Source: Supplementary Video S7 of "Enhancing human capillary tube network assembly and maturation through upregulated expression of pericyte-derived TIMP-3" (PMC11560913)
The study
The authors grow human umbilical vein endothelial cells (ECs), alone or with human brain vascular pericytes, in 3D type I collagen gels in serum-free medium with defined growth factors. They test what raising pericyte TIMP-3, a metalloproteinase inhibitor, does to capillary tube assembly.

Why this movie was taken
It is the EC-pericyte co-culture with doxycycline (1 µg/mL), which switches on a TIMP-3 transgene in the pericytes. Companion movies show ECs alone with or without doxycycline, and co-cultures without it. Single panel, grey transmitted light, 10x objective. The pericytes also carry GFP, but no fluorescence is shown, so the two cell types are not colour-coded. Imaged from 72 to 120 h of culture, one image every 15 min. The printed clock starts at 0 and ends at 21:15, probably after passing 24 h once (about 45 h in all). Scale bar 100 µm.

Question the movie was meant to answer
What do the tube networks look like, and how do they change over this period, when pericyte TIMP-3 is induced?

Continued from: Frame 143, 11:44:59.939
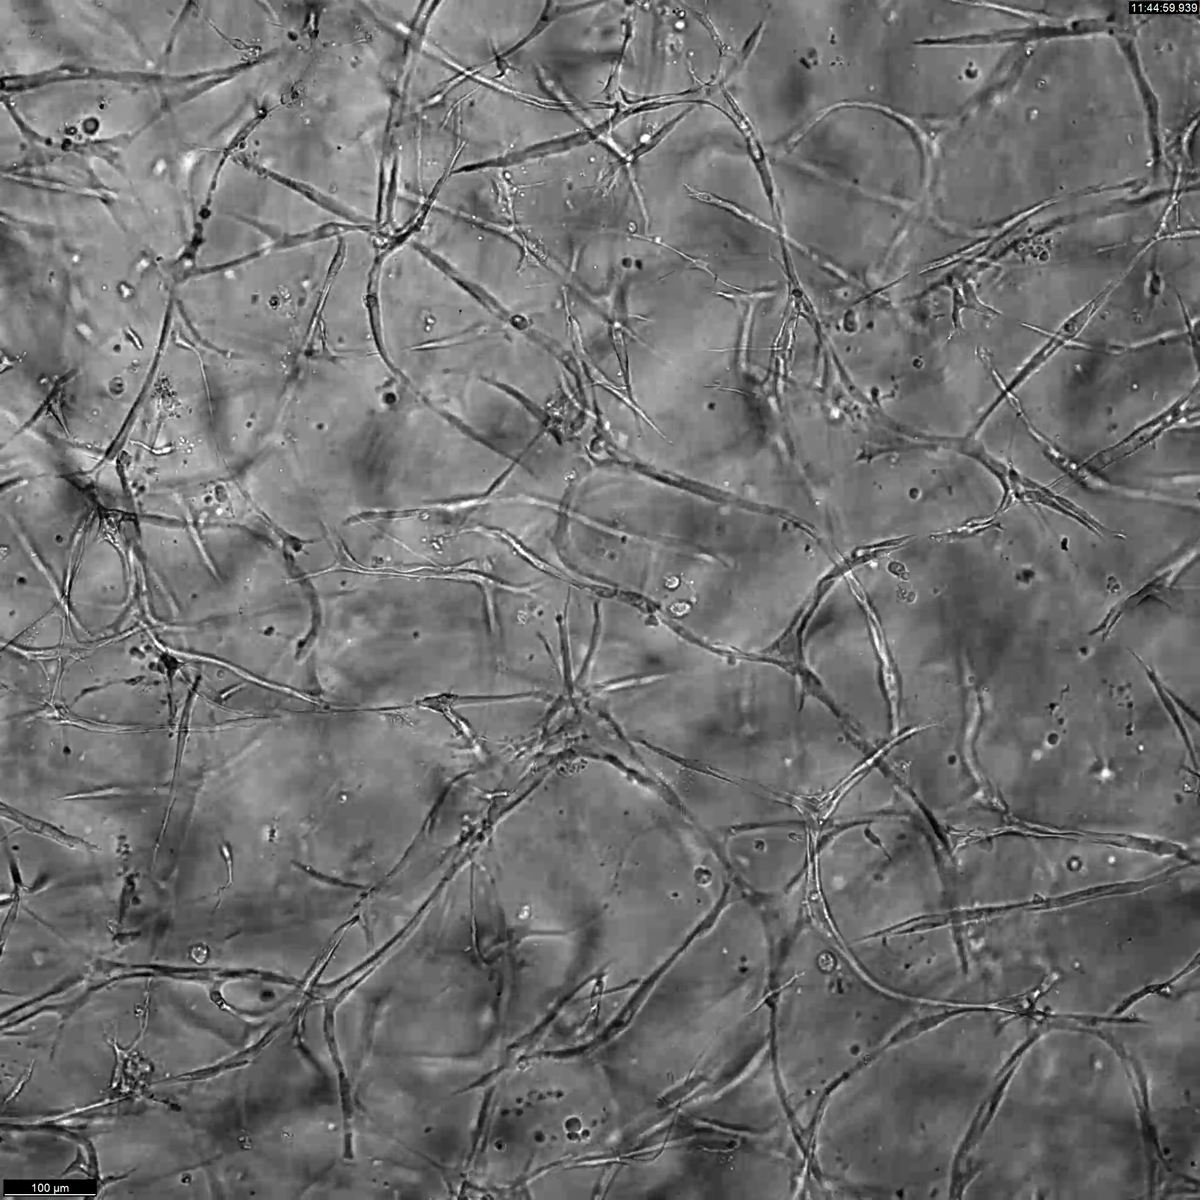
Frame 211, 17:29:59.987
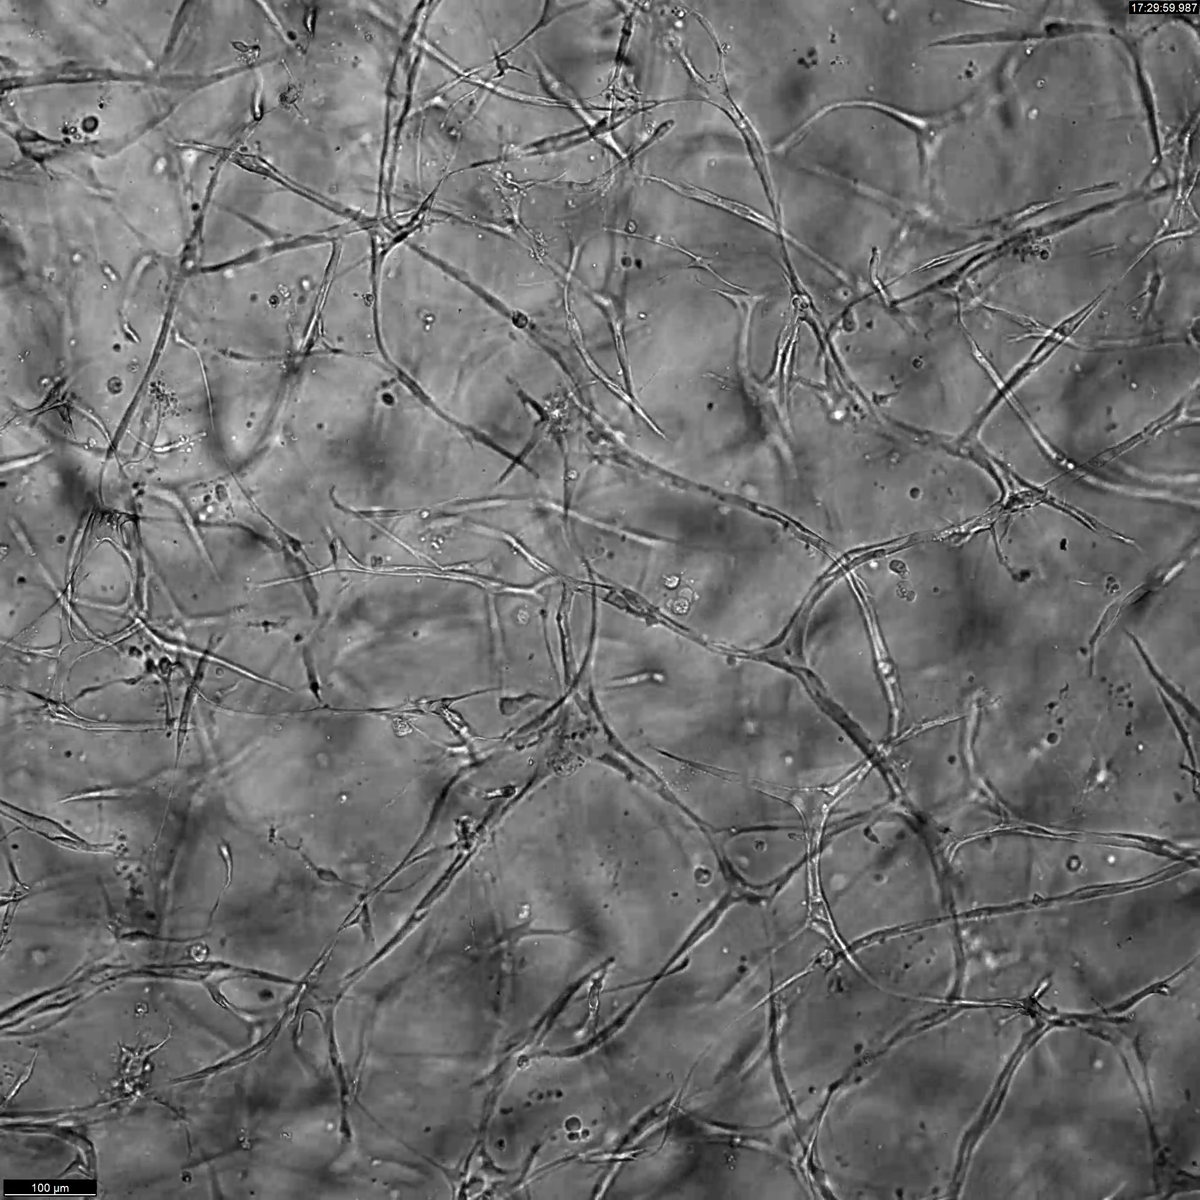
The cells are closing gaps: several tips cross open collagen to meet neighbouring cords, while spare branches disappear. At lower right, the long tapering process reaches the curved cord it was approaching, and a hanging branch nearby also meets a cord. Toward the upper right, a free tip advances about 60 µm onto the cord above, though depth overlap could mimic any of these joins. The central junction's upward protrusions now look like bridges to the cord above.

Elsewhere, the short branch under the long horizontal cord shortens by over 50 µm, and part of that cord thins beside a dark, compact cell, perhaps a retracting one.

The beaded upper-left segment is smoother and still continuous, so the damage did not spread. Either that cell recovered or a neighbour covered the gap.

Tips therefore still invade under TIMP-3 induction, possibly through residual protease activity, existing tunnels or pliable collagen. No broad lumen opens, so connection continues without obvious widening.

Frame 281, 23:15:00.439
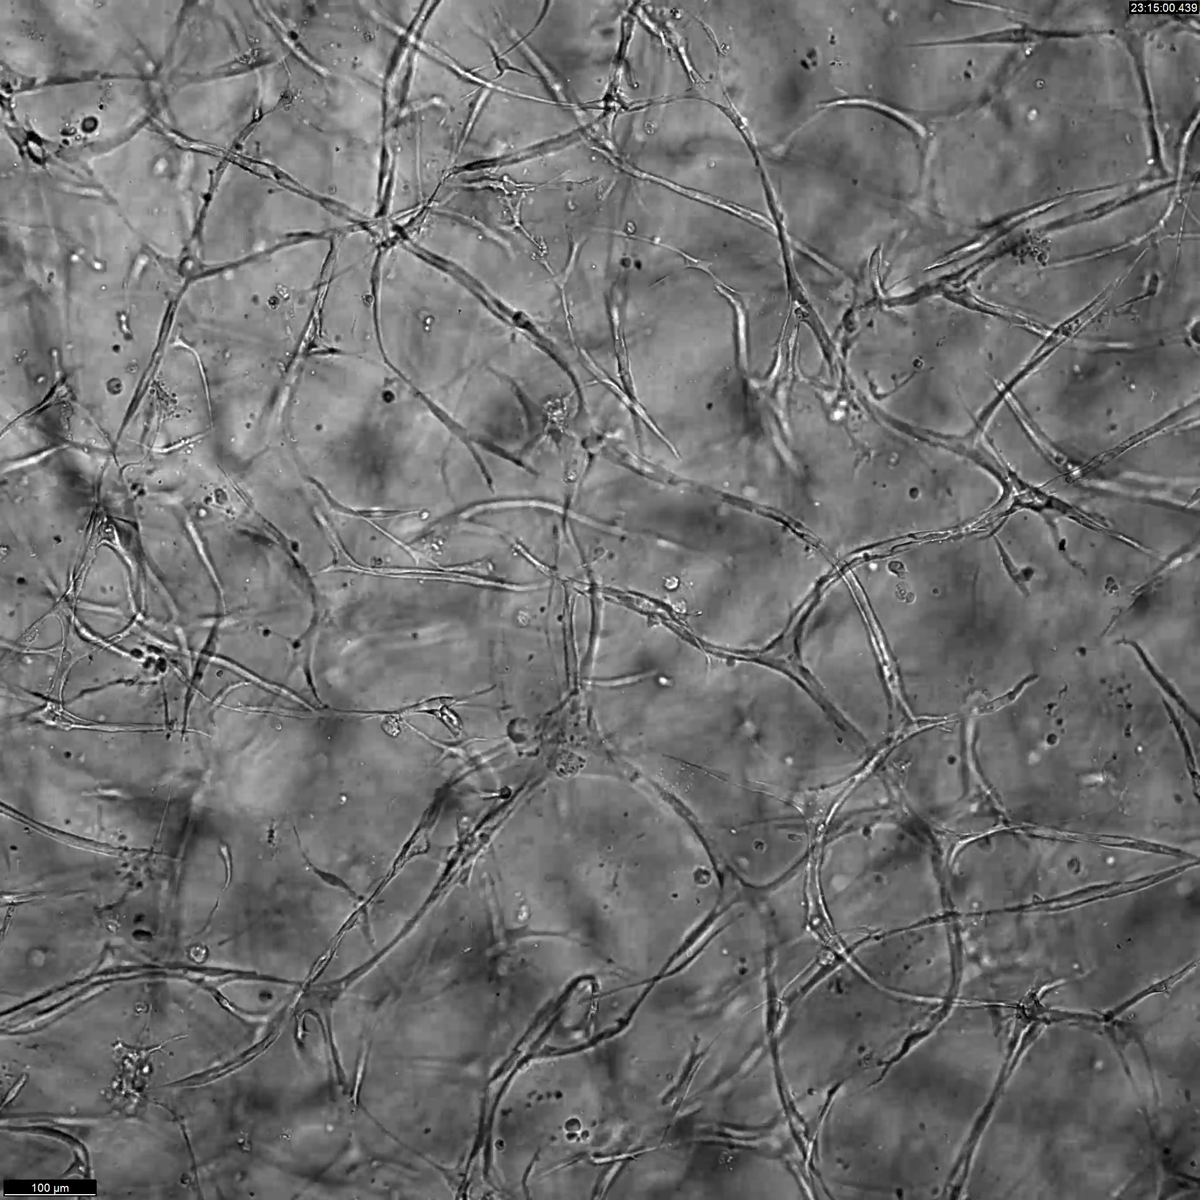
The cells are rerouting the network, making new links while giving up others at a similar pace. At upper left, a cord extends roughly 40 µm to meet the horizontal cord above. Near the dense left junction, two curved processes lengthen downward and seem to join the cords below, and at lower centre separate tips close into a loop. Depth overlap could mimic any of these joins.

Losses are just as clear. The thin crosspiece at upper left disappears midway, leaving a stub. On the right, a diagonal process pulls its upper end back by about 80 µm, and a lower-right cord now shows a gap. Contraction probably wins where adhesion or tip contact is weak.

The upper-left segment that had smoothed is thinner and knotted again, so its recovery was incomplete, yet it still spans the gap.

Tips therefore remain invasive, and breakage stays local. Cords remain slender with no obvious wide lumen, consistent with TIMP-3 restraining tube widening more than tip movement, though pericyte coverage could do the same.

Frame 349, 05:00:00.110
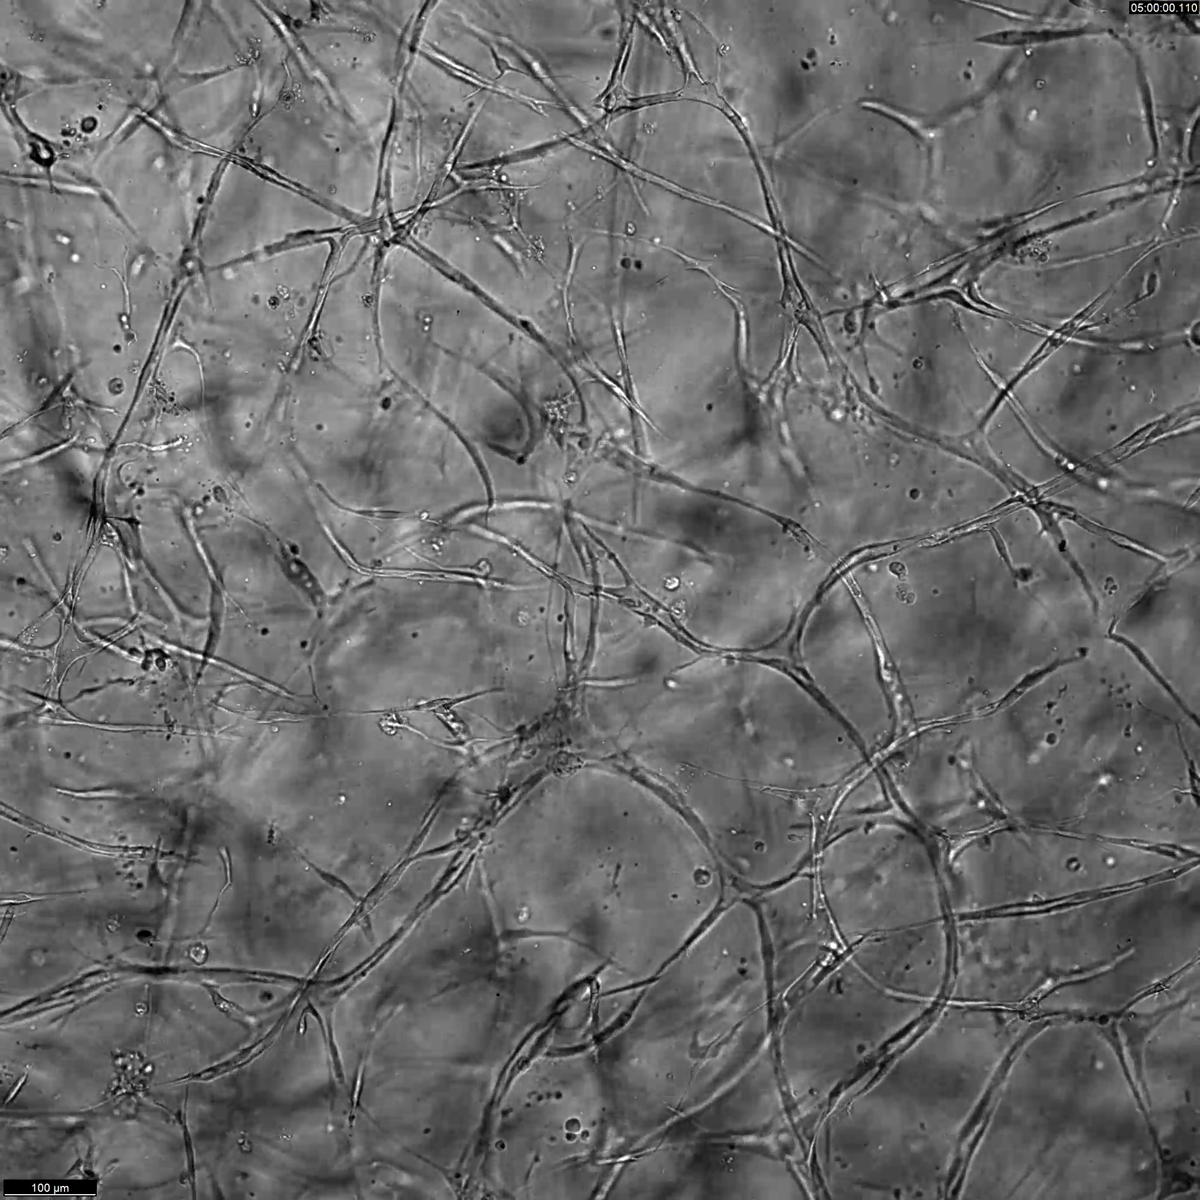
The cells are restoring broken routes and building new ones, most clearly on the right. The lower-right cord that showed a gap is continuous again. At the far right, the separated diagonal ends meet within about an hour and a half, forming a bend. Two other processes then head for that bend: the branch leaving the large loop lengthens by about 55 µm, and a process descending from the hub above thickens and advances by about 40 µm. Converging tips may follow existing tunnels or collagen aligned by traction. In related cultures, cells already inside tunnels remodel without MT1-MMP (PMC9441561), so this need not mean that TIMP-3 inhibition has failed.

Left of centre, the curved process near the dense junction puts out a side branch, then gathers into a thick, mottled spindle while its lower tail thins. This is probably the cell body contracting or moving along its process; vacuole formation or early injury is also possible. Just above, a tip advances about 25 µm onto the arched cord, and at lower right a new sprout extends into the gel.

The knotted upper-left segment is smoother again, so damage remains repairable under TIMP-3 induction, still without a clearly wide lumen.

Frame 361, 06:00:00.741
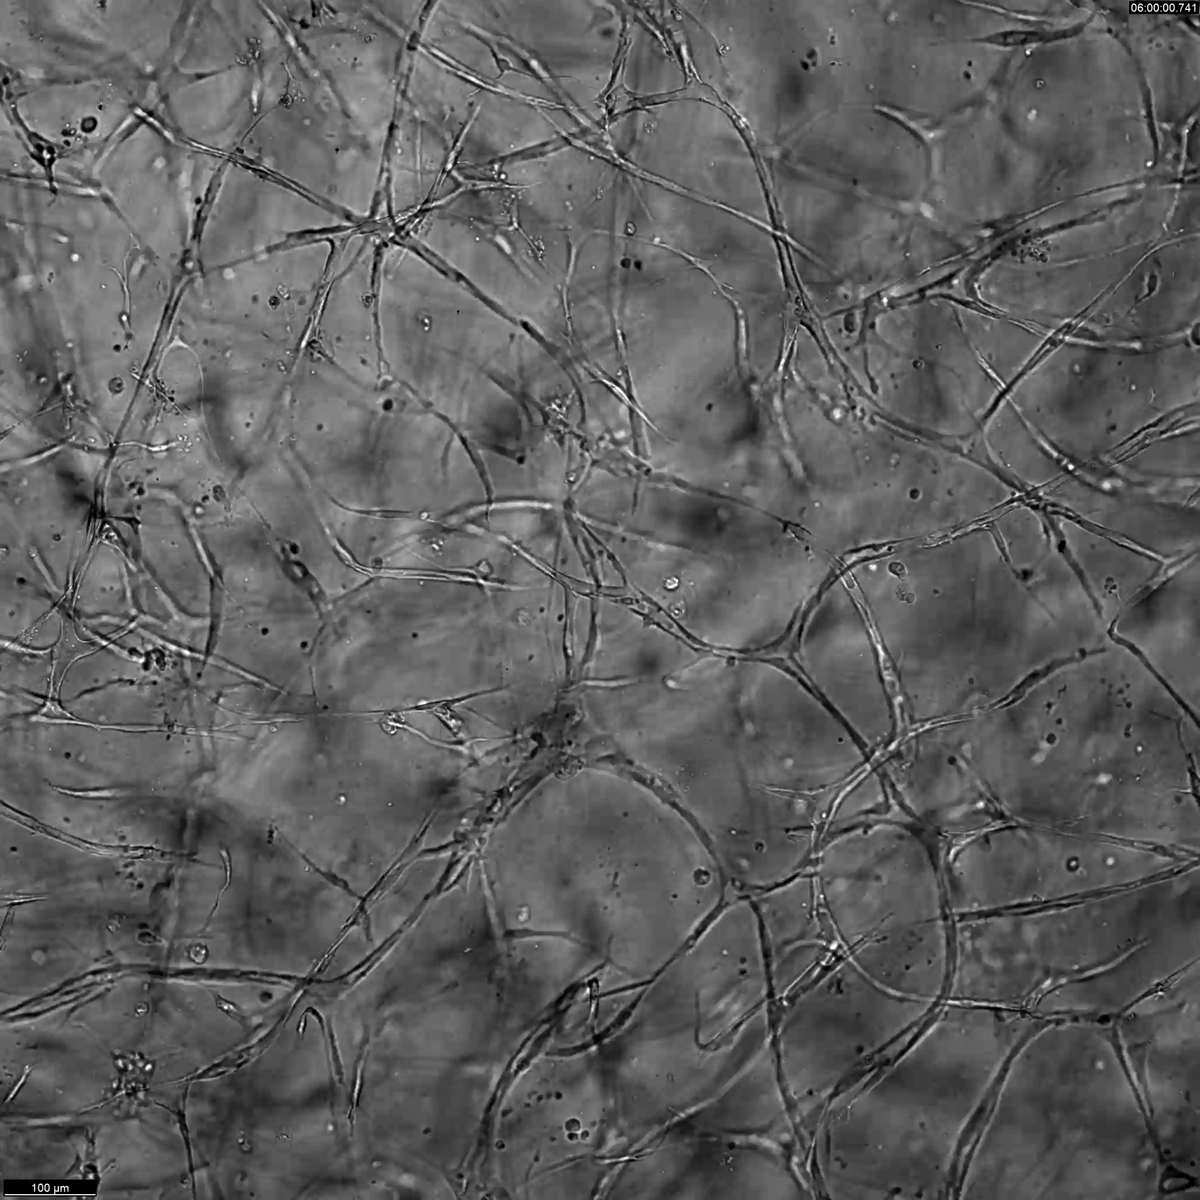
The cells keep the network's layout this hour while extending some tips and withdrawing others. On the right, the tip of the branch leaving the large loop advances roughly 20 µm to reach, or nearly reach, the bend where the separated diagonal had rejoined; overlap in depth could mimic contact. The lower-right sprout lengthens only slightly, whereas one arm of the Y-shaped process at upper right draws back by about 15 µm.

Below the upper-left hub, the long curved process changes from fairly smooth to uneven, thickening near the hub and knotting at its middle. Its cell is probably contracting and moving cytoplasm along the process, although early beading is possible and a slight focus shift may exaggerate it.

The mottled spindle becomes a little slimmer but persists, which argues against rapid disintegration without revealing whether its pale patches are vacuoles. Motility therefore continues under TIMP-3 induction, again without obvious tube widening.

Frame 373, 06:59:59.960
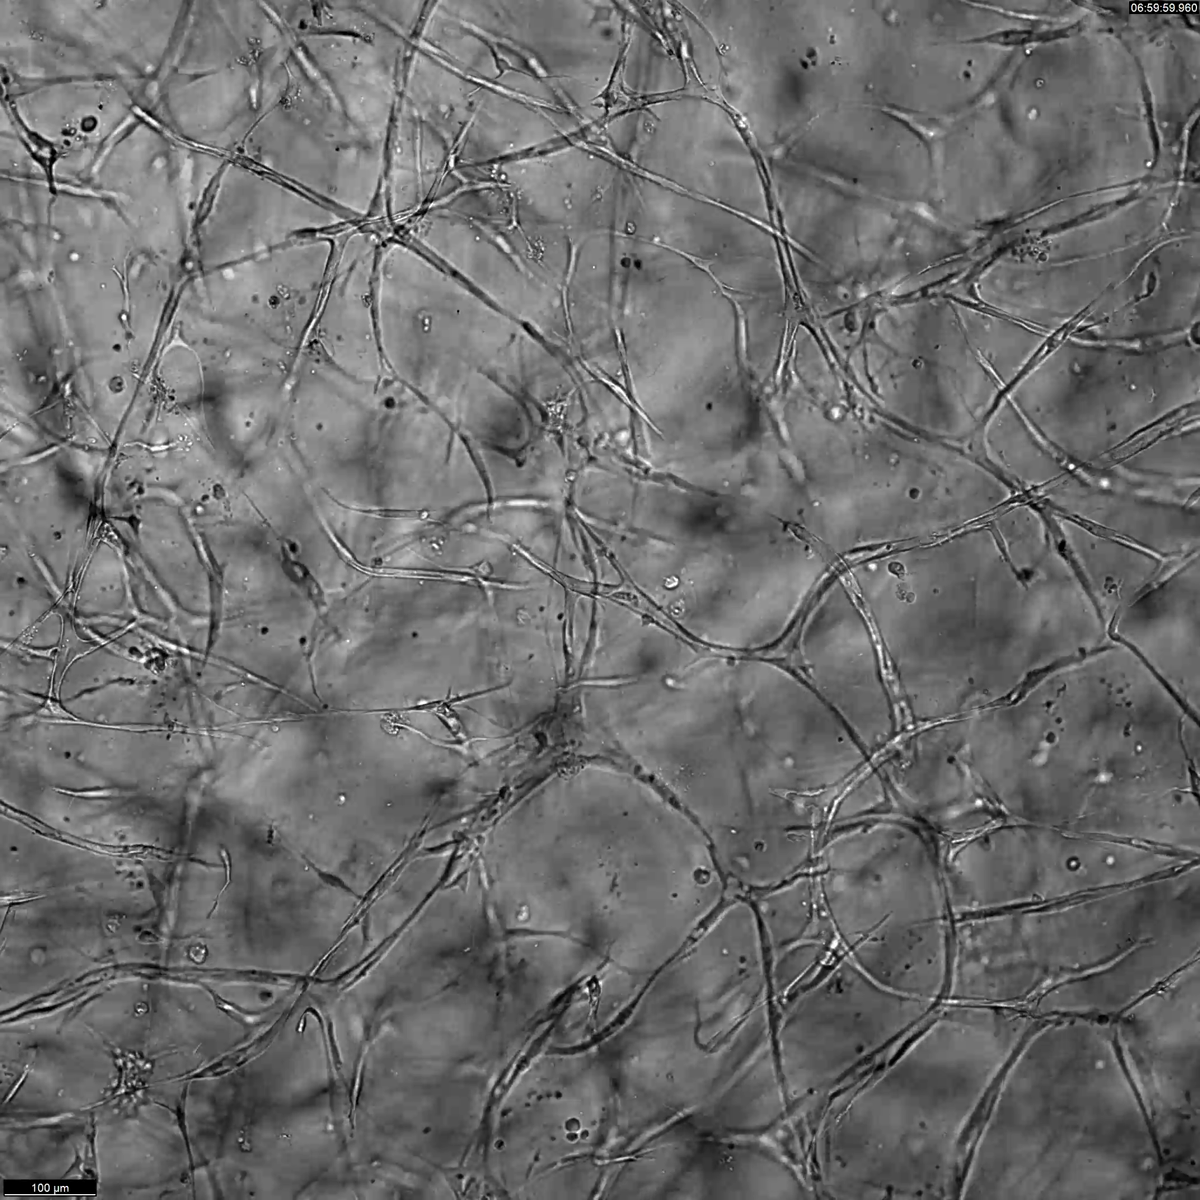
The cells complete a new junction at the far right while an older cord right of centre gives way. The branch leaving the large loop and the process descending from the hub now both reach the bend in the diagonal, joining three routes at one point, though depth overlap could mimic contact. Cytoplasm visibly thickens in the loop branch as it arrives, supporting a real link.

Right of centre, the long diagonal cord thins and a gap opens behind its spiky knot, while the short strand from the knot to the arched cord becomes more distinct again. The cell holding the knot has probably pulled material toward its attached end as its rear link failed. The thin crosspiece in the lower-central loop also disappears, and a slender process left of the large arch shortens.

Beside the upper-left hub, a short forked side arm gives way to a granular cluster, which suggests local blebbing or fragmentation, but the hub's main cords remain intact. The mottled spindle also survives. Tips therefore still connect under TIMP-3 induction and losses stay local, while the slender cords show no obvious widening.

